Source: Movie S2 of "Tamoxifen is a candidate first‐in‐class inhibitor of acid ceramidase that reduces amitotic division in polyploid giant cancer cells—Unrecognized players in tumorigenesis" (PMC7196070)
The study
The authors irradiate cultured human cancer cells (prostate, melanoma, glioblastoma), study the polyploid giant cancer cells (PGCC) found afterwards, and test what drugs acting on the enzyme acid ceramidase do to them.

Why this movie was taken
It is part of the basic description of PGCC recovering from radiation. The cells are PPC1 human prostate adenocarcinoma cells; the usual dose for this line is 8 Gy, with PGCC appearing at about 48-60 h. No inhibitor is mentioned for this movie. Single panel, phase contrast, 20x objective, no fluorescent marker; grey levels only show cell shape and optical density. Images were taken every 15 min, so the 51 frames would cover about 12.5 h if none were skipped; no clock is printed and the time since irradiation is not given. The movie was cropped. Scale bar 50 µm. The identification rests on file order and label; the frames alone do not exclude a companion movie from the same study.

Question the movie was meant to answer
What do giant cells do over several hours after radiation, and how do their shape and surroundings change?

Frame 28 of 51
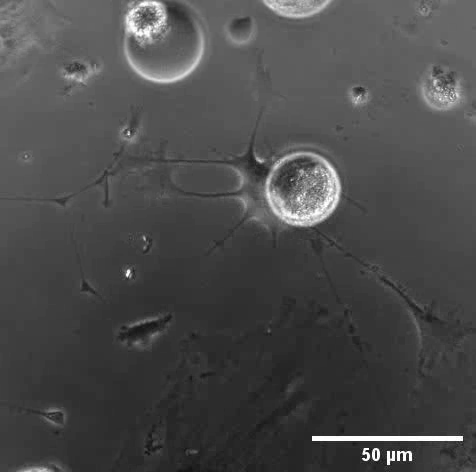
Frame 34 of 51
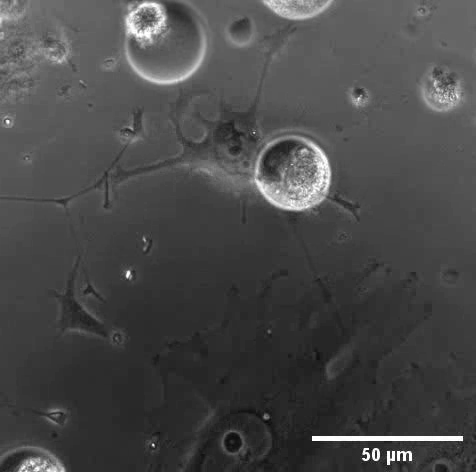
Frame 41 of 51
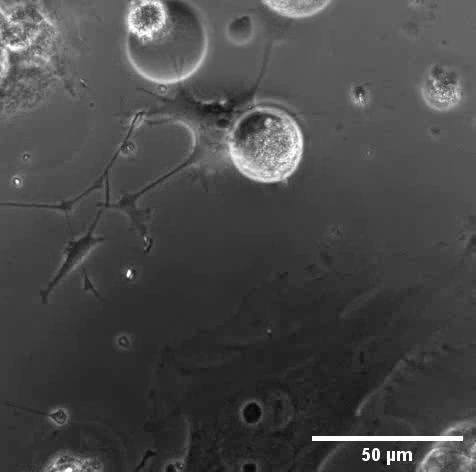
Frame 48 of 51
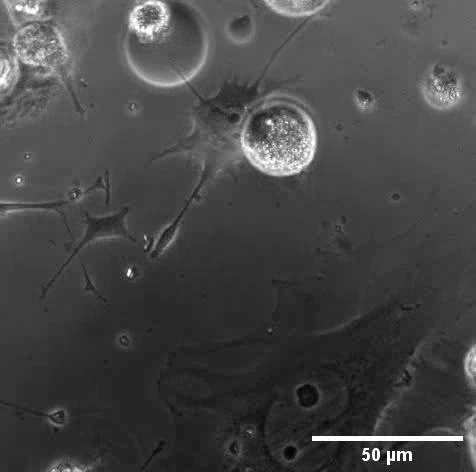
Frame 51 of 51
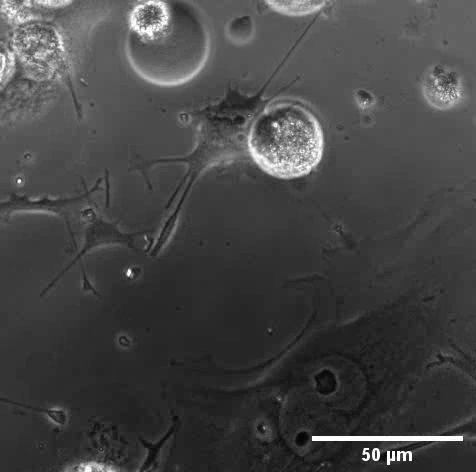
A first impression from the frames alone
The separated piece leaves a ring-like body on the substrate as it crawls away. The notes say the piece absorbed its bead. The sheets suggest more happened. From about frame 29 a small ring-like body sits at the piece's side and then its trailing tip. It stops moving by about frame 33. By frames 35-36 the piece has pulled away, and the body stays at the same spot to frame 51, about 4 h. It looks about 4-5 µm across. Migrating cells are known to leave vesicles on retraction fibres (migrasomes), though those are usually smaller. Shedding by a possibly anucleate piece would show that rear-release machinery, or simple membrane pinching, works without the cell body. The link to the earlier bead that ran along the arm (frames 18-22) is inference. Settled debris picked up and dropped is the main alternative.

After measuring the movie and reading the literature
A crawling cell fragment drops a carried bead
In one filmed event, a small ring-like bead of a kind already seen on or in the giant cell when the movie began passes along an arm to a piece that breaks off, rides with it for about three hours, and stays on the dish when the piece crawls away.

Two needed tests are missing. Nothing here shows whether the body was inside or on top of the cell, and an attempt to follow it without a break failed: the filter is at chance in several frames of 12-16 and 24-28. The event is also single: one body, one piece.

The release itself is real. A small ring-like body sits at the flank of the piece that broke off the giant cell, moves to its rear, and stays on the bare dish when the piece crawls off. A filter made from the resting body matches that spot in 19 of 19 frames from 33 to 51 and in none of the 32 before; the body then moves by only about 0.2 µm. Its diameter is nearer 2.5-3 µm than 4-5 µm.

The reading as shedding by the piece is not supported. A matching body is already on the trailing skirt of the intact giant cell in 10 of 10 frames from frame 1, and on the retracting arm at frames 21 and 22, with scores almost nothing else in the field reaches. By eye it is at the arm's base at frames 17-20. It is lost in the bright flank of the piece, glimpsed at 25, and emerges at 29. The simplest account is one bead, passed on as the arm snapped back and dropped when the piece turned. Against this, the parent carried a second similar bead, and the bead's centre is dimmer after deposit. I put passive carriage at about 75%.

Whole cells do the same. In Movie S3, recorded with inhibitor, two bodies are moved by cells and left on bare substrate. In Movie S1 debris shifts near cell edges, without a traced drop. Neither movie shows a fragment doing it.

A migrasome is unlikely, since those grow over hours on retraction fibres. Expulsion of an engulfed particle stays possible.

Figure 2C uses this movie and shows the bead in two panels without comment; the authors call the piece a daughter cell with a nucleus. I could not see a clear nucleus, but that is open without a DNA stain. The nearest work opened shows amoebae carrying particles; what remains new is only that the carrier is a broken-off piece. A membrane dye plus a pH-sensitive dye on debris, imaged every minute, would separate carriage from expulsion. Interest is low.

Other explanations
1. Body inside the cell (engulfed debris or vacuole), inherited by the piece and expelled: about 15%. For: unresolved inside the bright flank at f24 and f26-28; centre brightness changes. Against: bright and refractile beside the thin arm at f21-22, protrudes at f29. Not separable by phase contrast.
2. New vesicle made by the piece (migrasome, bleb or pinched rear): about 7%. For: ends at the trailing tip; 0.5-3 µm migrasomes overlap its size; the f24-28 gap allows one bead to vanish and another body to form. Against: a matching body was on the parent about 7 h earlier and reached the piece at f21-23; at f29 it is at the flank, not on a fibre; no growth seen, while migrasomes take hours.
3. Another debris particle arriving during f23-28: about 3%. For: dark particles drift close, e.g. (187,316) at f23. Against: those seen in f24-27 have dark centres and lie right of the piece, while a bright body is in its flank at f25.
4. Lying on the substrate beforehand: excluded; site score at most 0.38 before f33, and the body moves in f29-33.
5. Compression or focus artefact: excluded for the release; it lasts 19 frames, though blurred at f37 and f39.

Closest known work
Nearest opened: PMC6364505 (passages). Dictyostelium cells pick up and carry microparticles by unspecific adhesion. Same: a motile cell carries a loose particle. Differs, and all that is left as new: the carrier is a piece broken off a cancer cell that received the bead from its parent (1 event).
PMC11473597 (opened, passages): migrasomes of 0.5-3 µm form over hours at tips or junctions of retraction fibres and are left behind. Differs: here a matching body predates the piece and is not seen growing on a fibre.
PMC9142539 and PMC12904004 (opened, passages): PGCC progeny and budding; no cargo deposition in the passages read.
PMC3430864 (abstract only): non-lytic expulsion of Candida from macrophages; relevant to rival 1.
PMC4552846 (abstract only): anucleate fragments keep blebbing after being cut off.

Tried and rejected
Fixed-size template search of S1 and S3: no lasting tracks, but it missed rings visible by eye, so not used as a negative. Multi-scale repeat returned no output. Radial-symmetry centring was noisy near cell edges. Raw patch SD at the final site was confounded by the piece crossing it. Gap-closing with a smaller template against comparison windows failed at f11-17 and f24-28, so continuous tracking is not claimed.

